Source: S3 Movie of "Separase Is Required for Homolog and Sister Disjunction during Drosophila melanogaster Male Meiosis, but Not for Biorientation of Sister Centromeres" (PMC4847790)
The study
In fly males, homologous chromosomes are held in pairs (bivalents) without recombination, by an alternative conjunction system that includes the proteins MNM and SNM. The authors deplete subunits of the protease complex separase in spermatocytes and use fixed preparations and live imaging to test what it does in the two meiotic divisions.

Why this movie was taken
It is the control, without separase depletion, for a matching movie with depletion. Cysts released from dissected testes were filmed by spinning disc confocal microscopy during the first meiotic division. Spermatocytes express MNM-EGFP (green), which early in meiosis I is mainly in a prominent spot on the paired X and Y chromosomes, and the histone His2Av-mRFP (shown magenta), which marks chromatin. Single merged panel; stacks of 30 planes 0.5 µm apart, one every 30 s; printed clock from 0 to 43 min. Scale bar 5 µm. Parts of neighbouring cells are also in view.

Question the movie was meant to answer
Where is MNM-EGFP during the first meiotic division, does its signal change, and how does its behaviour relate in time to that of the chromosomes?

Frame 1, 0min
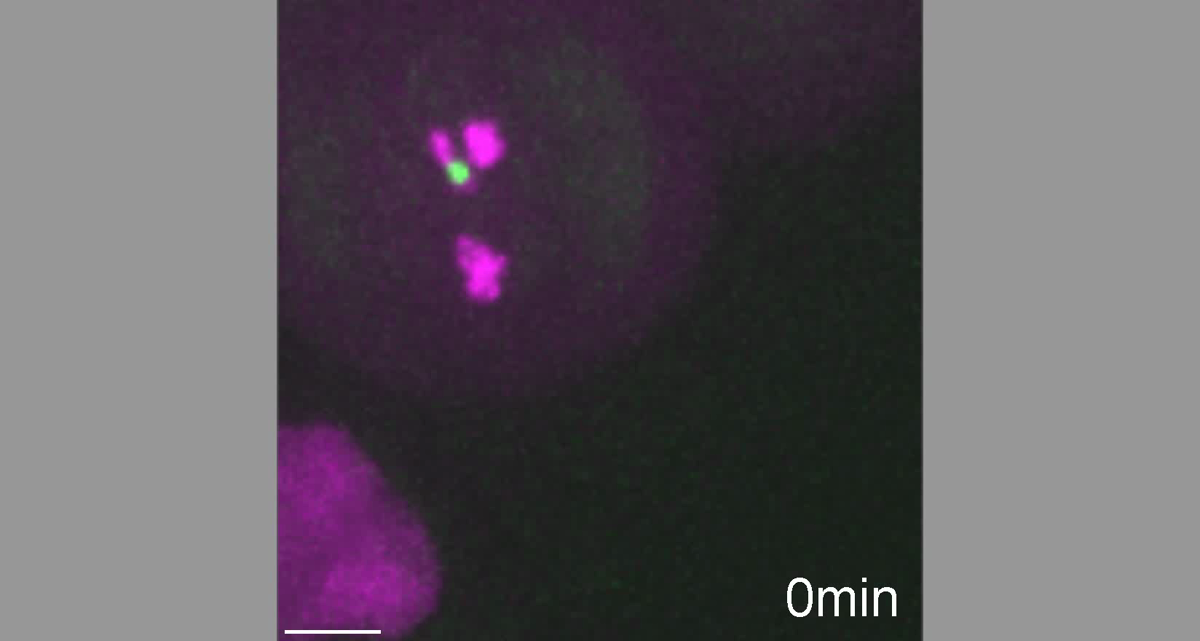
This is a primary spermatocyte in meiosis I, when homologous chromosomes must stay paired until the spindle has attached them to opposite poles, then let go together. In most organisms crossovers and sister cohesion hold the pair. Fly males lack crossovers and use MNM and SNM instead, so something must end that conjunction at anaphase. Separase, the protease freed when the anaphase-promoting complex destroys securin, is the candidate the study tests. This undepleted cell sets the normal timing: does MNM-EGFP stay, move or fade as homologues part?

The cell is probably in prometaphase I. His2Av-mRFP chromatin is already condensed into compact masses, two large ones roughly 6 µm apart that are most likely the two major autosomal bivalents, and they have not gathered into one group. MNM-EGFP forms a single bright spot between an elongated chromatin piece and a fainter one, as expected for the paired X and Y; in other work this spot lies at their rDNA pairing sites. The intact spot suggests that conjunction is still in place. The autosomes show no clear MNM signal, though lower amounts could escape detection. The neighbouring nucleus has diffuse, uncondensed chromatin, so it is not dividing.

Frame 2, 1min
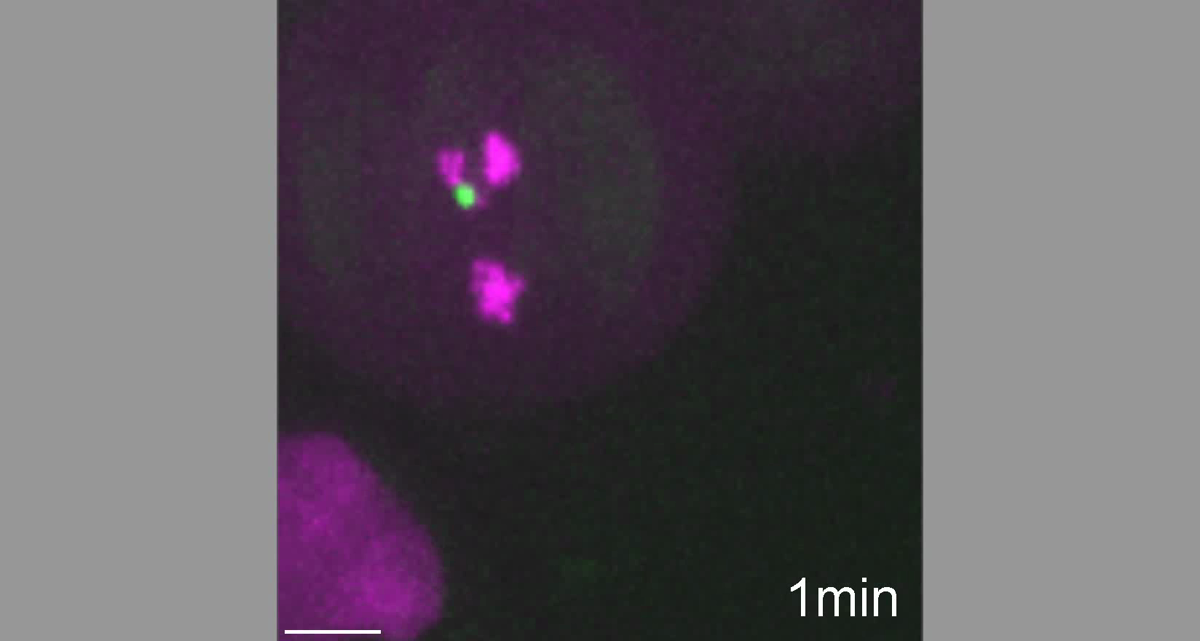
The bivalents stay joined and unaligned, as expected in prometaphase I, when kinetochores are still making and correcting their attachments to spindle microtubules. The chromosomes all shifted about 1 µm the same way along with the cell's outline, so most of this movement belongs to the whole cell. Relative to each other they barely moved, and the two large autosomal masses remain about 7 µm apart.

What did change is small. The upper autosomal bivalent looks narrower and more pointed, and the elongated sex-chromosome piece now has a notched, forked end. Turning or microtubule pulling could do either, and one minute cannot separate them. A fork might be sister arms or simply a new viewing angle.

MNM-EGFP is still one compact, bright spot between that piece and its faint partner, with no split or clear dimming. The X–Y link therefore probably still holds, and nothing yet suggests that separase has been activated.

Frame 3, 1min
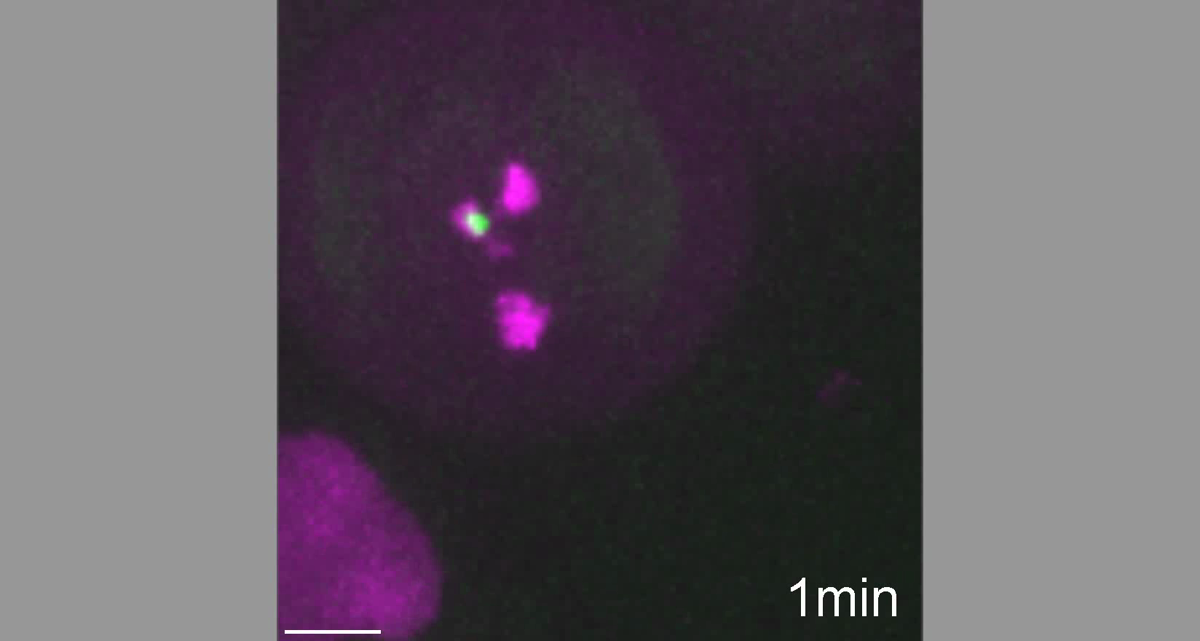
The X–Y bivalent turns within the cell while staying joined, which suits prometaphase I, when microtubules push and pull on bivalents whose attachments are not yet settled. The whole cell moved about 2 µm and carried its chromosomes along. The autosomal masses kept their 7 µm spacing, so these bivalents have not begun to congress.

Against that shared movement, the larger sex-chromosome piece has shifted by roughly 1 µm, become shorter and rounder, and now overlaps the MNM-EGFP spot. The fainter partner shows more clearly on the other side. The bivalent has probably tilted in depth, since real compaction within about half a minute is unlikely. The fork seen earlier has gone, which favours viewing angle as its cause.

MNM-EGFP is still a single bright spot between the two pieces. Its paler part is overlap with His2Av-mRFP chromatin, not loss of MNM. The link appears to move with the bivalent, with no sign of conjunction ending.

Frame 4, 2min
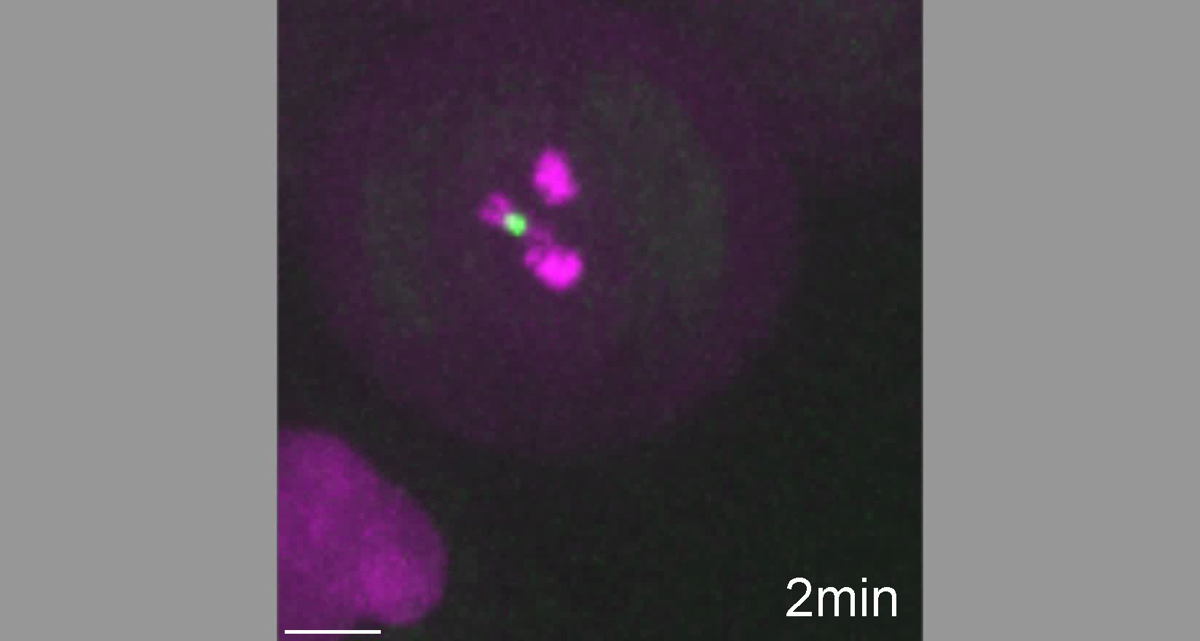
One autosomal bivalent makes a fast move toward the others, the first clear relative chromosome movement in this cell and typical of prometaphase I. The lower autosomal mass has come about 2–3 µm closer to the upper one, cutting their spacing from roughly 7 to under 5 µm, whereas the upper mass and the X–Y bivalent mostly shared the drift of the whole cell. Microtubule pulling or pushing on its kinetochores probably drove this, although a tilt in depth could account for some of the shortening. One such step does not establish stable alignment. The moved mass also looks broader, with a dimmer lobe near the faint sex-chromosome partner; that could be its own chromatin turning or overlap with that partner.

The X–Y pieces now flank MNM-EGFP in line, and the larger one appears forked again, supporting the tilt inferred earlier. The spot remains single, compact and bright, so X–Y conjunction probably persists through this movement.

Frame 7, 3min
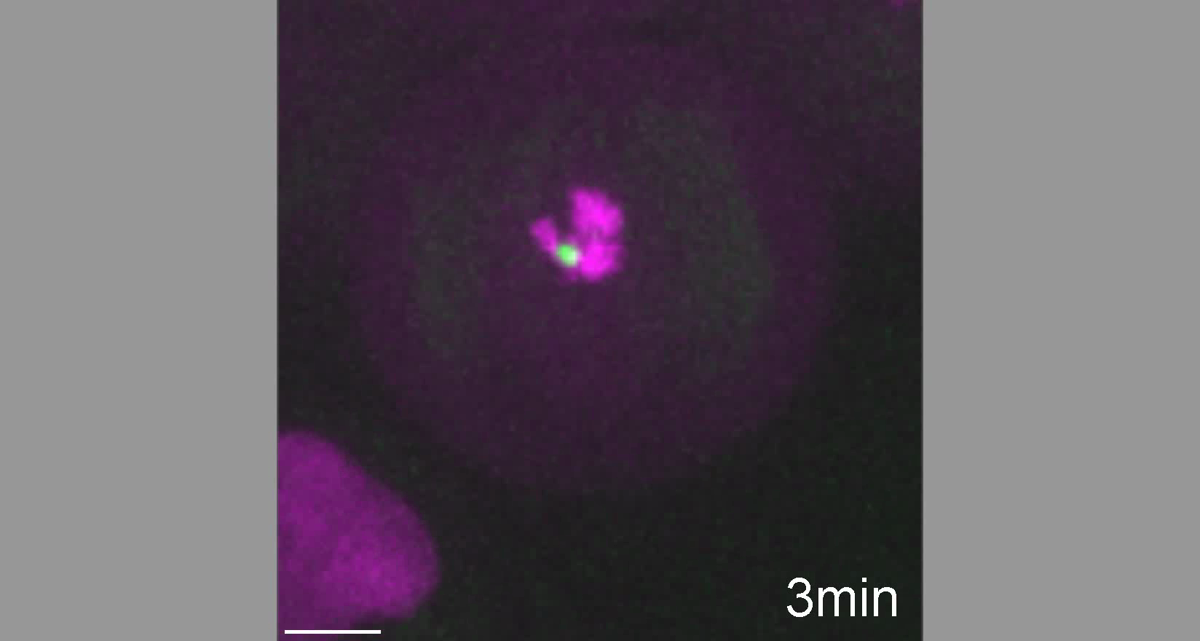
The bivalents are gathering into one group, as expected when prometaphase I spindle microtubules bring them together. The lower autosomal bivalent continued the approach begun in the last interval. Its distance from the upper one fell from nearly 5 to about 3 µm early on, then more slowly to just over 2 µm. The upper one largely followed the whole cell's 2–3 µm drift, so the lower one did most of the relative moving. Persistence across several time points makes directed congression more likely, though tilt in depth could still exaggerate the closeness. Contact between the masses in this view does not prove that a stable metaphase plate has formed.

The X–Y bivalent joined this group: its larger arm stays separately visible, while its faint partner is now mostly hidden against the autosome. MNM-EGFP passed briefly over autosomal chromatin and then reappeared beside it, still a single bright spot. That is overlap rather than clear transfer or loss, so X–Y conjunction probably persists as the chromosomes gather.

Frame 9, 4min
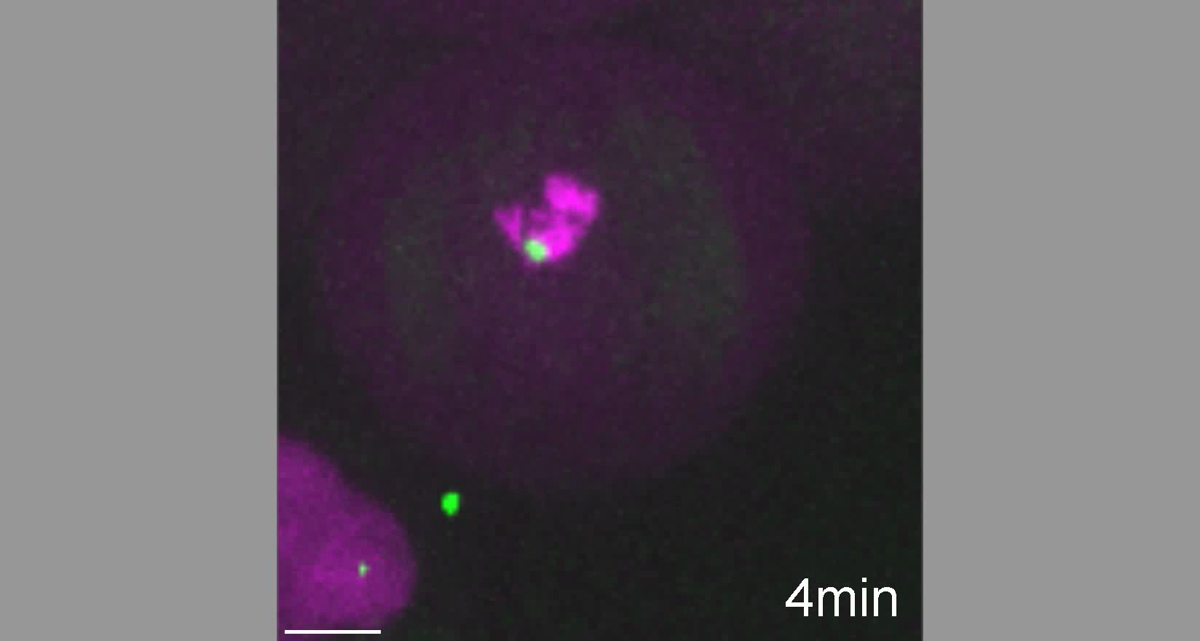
The bivalents stay gathered and keep jostling in place, as expected when attachments are still being adjusted late in prometaphase I. The cell drifted another 1–2 µm and carried the group with it. Within the group, the autosomal masses now look joined by a continuous strip of chromatin, and the larger sex-chromosome piece is splayed again. A small chromatin piece has appeared in the gap between them; it could be the sex-chromosome partner, the tiny fourth chromosome or an autosomal arm. The group is still open and irregular, so a settled plate is not evident.

MNM-EGFP swung clear of the autosomal chromatin, then overlapped it again, while remaining one compact spot at the base of the sex-chromosome piece. X–Y conjunction therefore probably still holds.

A bright spot also appeared abruptly outside the cell, with a tiny one over the neighbouring nucleus. Neither is likely to be MNM released from this bivalent, whose own spot is intact; drifting fluorescent particles are more plausible.

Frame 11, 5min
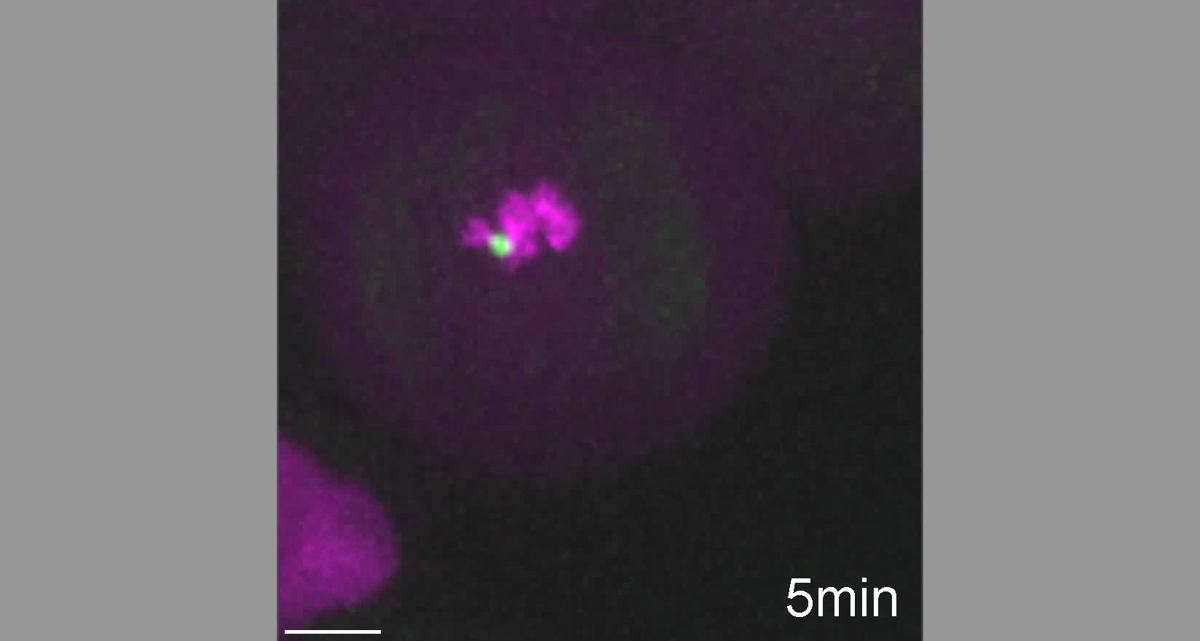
The bivalents are still turning and rearranging within their group, so late prometaphase I continues without a settled plate. The cell drifted a little over 1 µm and took the chromosomes with it. Within the group, the upper autosomal bivalent first pulled partly clear of the lower one, then came to lie beside it. The strip that seemed to join them was therefore probably overlap or brief contact, not a physical link. The two autosomal masses and the larger sex-chromosome piece now form a loose, uneven row about 6 µm long. This could be the start of alignment, but rotation of the group could look the same.

MNM-EGFP briefly overlapped chromatin, then settled between the sex-chromosome piece and the neighbouring mass, still one compact, bright spot. X–Y conjunction thus probably withstands this jostling, with no sign yet of separase acting.

The two spots outside this cell vanished by the next time point, which supports passing particles or a one-frame artefact.

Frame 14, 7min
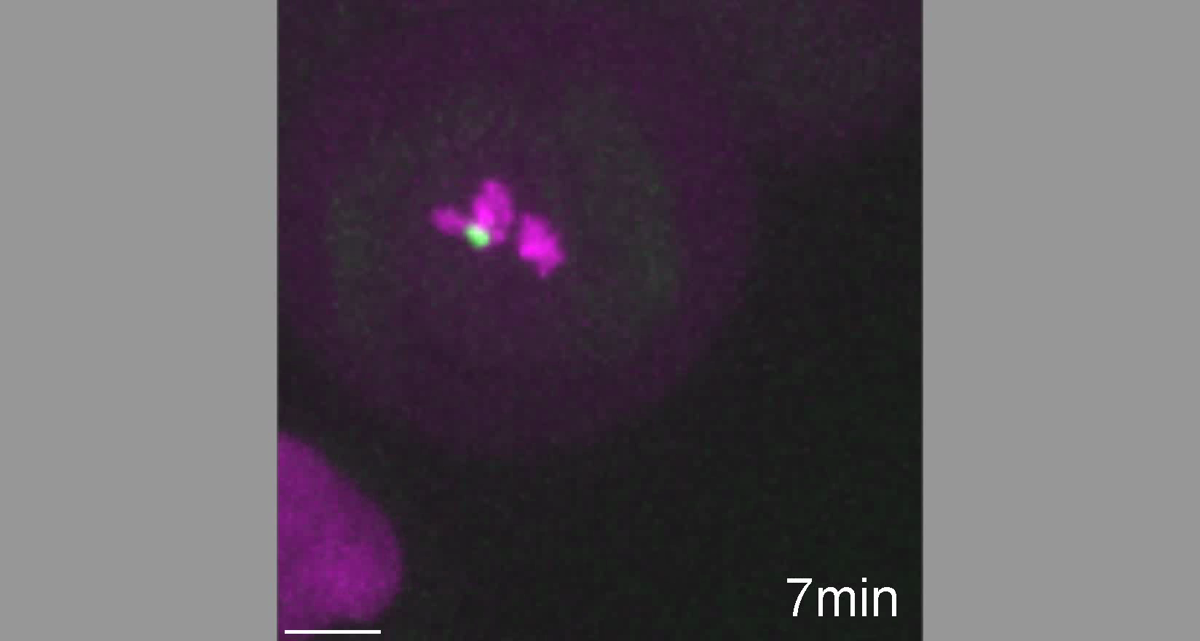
One autosomal bivalent separates from the rest of the group, so attachments are probably still being adjusted in late prometaphase I. The outer autosomal mass, farther from the X–Y bivalent, moved about 2 µm relative to its autosomal neighbour over several time points. Their spacing grew from about 2 to just over 3 µm, and a clear gap opened between them. The steady movement suggests a microtubule pull or push on this bivalent, although rotation of the group could contribute. It is not homologue separation: the mass leaves as a single compact body and does not divide into two halves. The clean gap also confirms that the two autosomal masses were not physically joined, and weakens the idea that their row was settling into a plate.

The X–Y bivalent stayed beside the inner autosome. MNM-EGFP became paler while over chromatin, then cleared it as the same compact, bright spot, so this was overlap, not lasting loss. X–Y conjunction probably persists.

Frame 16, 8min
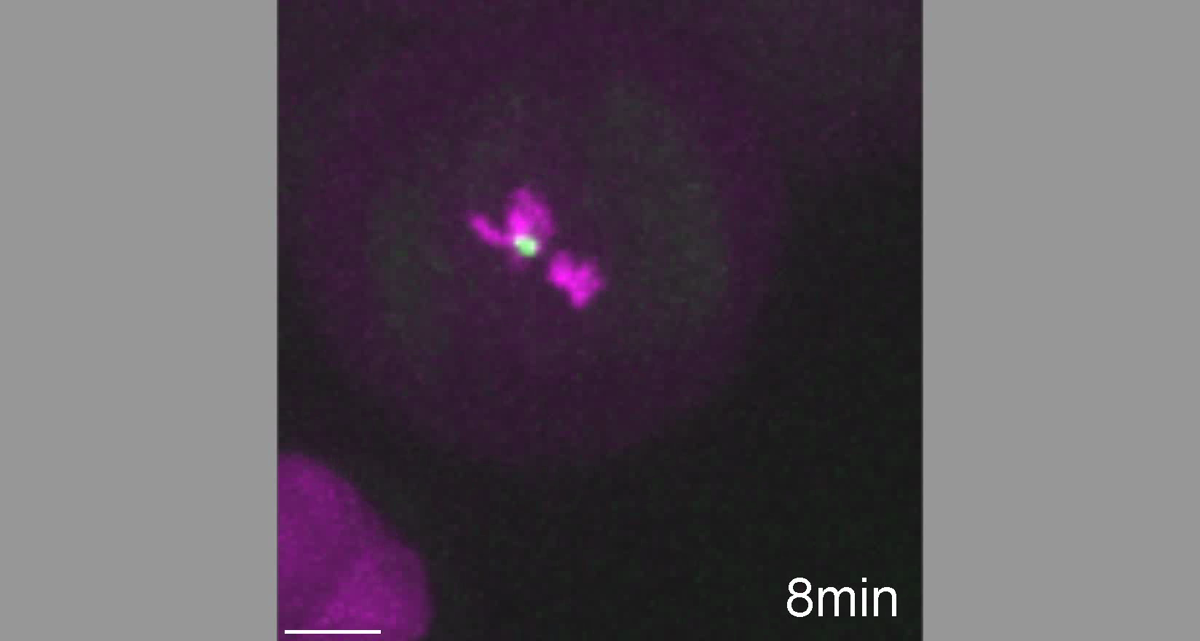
The outer autosomal bivalent keeps moving away from the group, so the bivalents are still positioning themselves in late prometaphase I. Its distance from the inner autosome grew steadily from just over 3 to about 4 µm, beyond the drift shared with the whole cell. This continued direction favours a microtubule-driven move, though rotation of the group is still possible. The mass now looks lobed, but its lobes remain joined; they could be chromosome arms seen from a new angle and are not evidence of homologue separation.

The X–Y bivalent is also reorienting. Its visible arm first foreshortened, then extended as a thin, curved strand, with its tip about 3 µm from MNM-EGFP. A pull on a bivalent that is still held together could draw the arm out, but tilt could also explain the change. MNM-EGFP first stood clear of chromatin, then swung back against the inner autosome and became paler where they overlap. It remains one compact spot at the arm's base, so conjunction probably still holds.

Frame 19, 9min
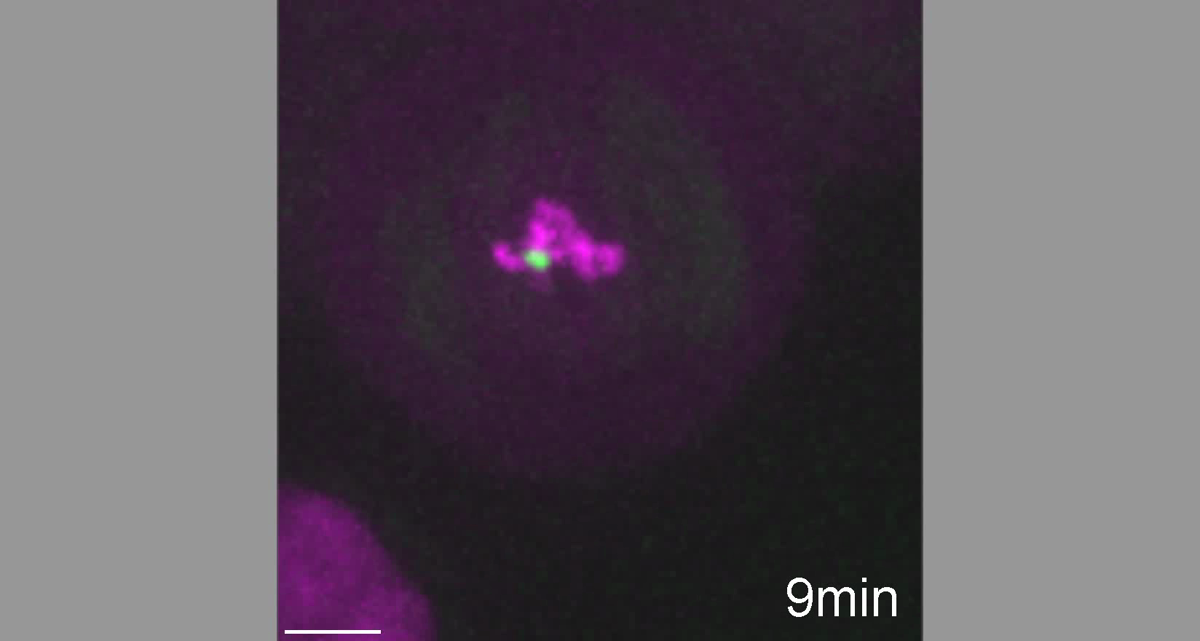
The outer autosomal bivalent reverses and rejoins the group, so its earlier departure was an excursion, typical of prometaphase I kinetochores that are still gaining, losing or correcting microtubule attachments. Its spacing from the inner autosome fell from about 4 to just under 3 µm, mostly in the later part of the interval, and the gap closed until the masses touched. The outer one made most of the movement relative to the cell. Rotation of the group could exaggerate the approach, and contact alone does not show a stable plate. The lobes of the returning mass have turned but stay together, with no homologue separation.

The X–Y bivalent swung too: its arm shortened from about 3 to 2 µm and came to lie more nearly in line with the outer autosome, probably by tilting. Faint chromatin beyond the MNM-EGFP spot may be its partner. The spot cleared the overlapping chromatin early and stayed single and bright, so conjunction probably still holds.

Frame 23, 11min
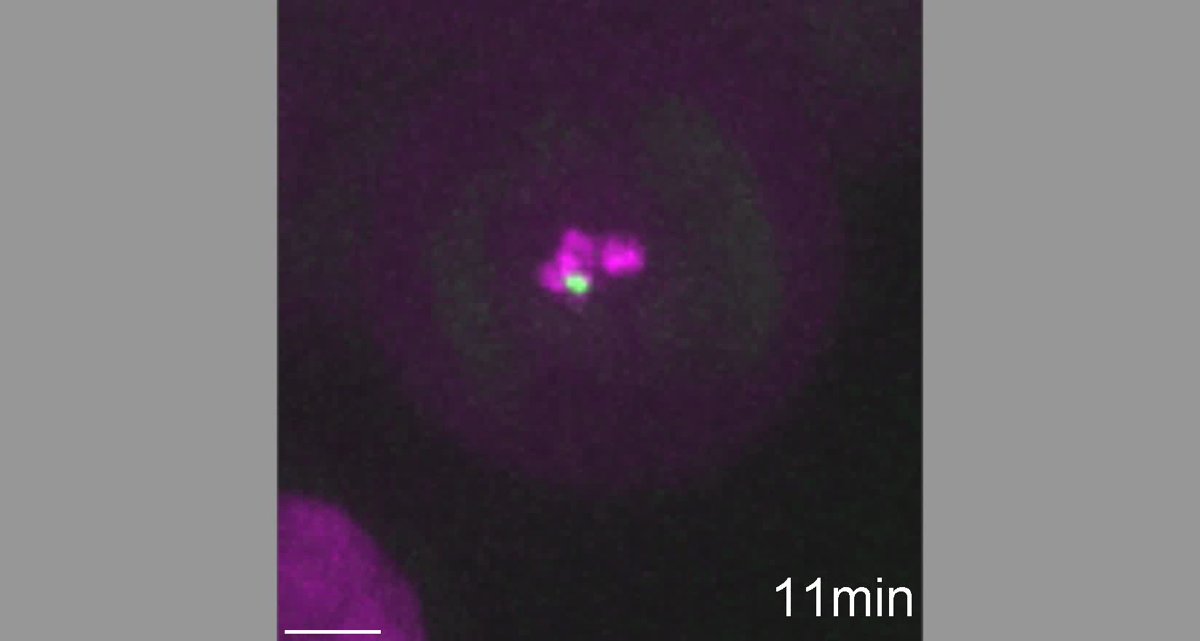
The bivalents pack more closely, as expected late in prometaphase I when opposing spindle pulls begin to balance. The group shortened from about 7 to under 6 µm as the cell drifted roughly 2 µm. The outer autosome stayed within about 2–3 µm of the inner one and became rounder, by compaction or tilt; only a narrow gap comes and goes, so its return has held. Faint crescents of signal, possibly mitochondria or membranes lining the spindle, flank the chromosomes. If so, the loose row lies across the spindle, as a forming plate would, but it is still uneven.

The thin sex-chromosome arm folded against the inner autosome early on, probably by swinging or tilting. MNM-EGFP paled briefly over chromatin and recovered as one compact spot, with faint likely partner chromatin beyond it. X–Y conjunction probably persists.

A streak and dot flashed away from the chromosomes for one time point. Their shape suggests a detector event, now likelier than particles for the earlier spots too.

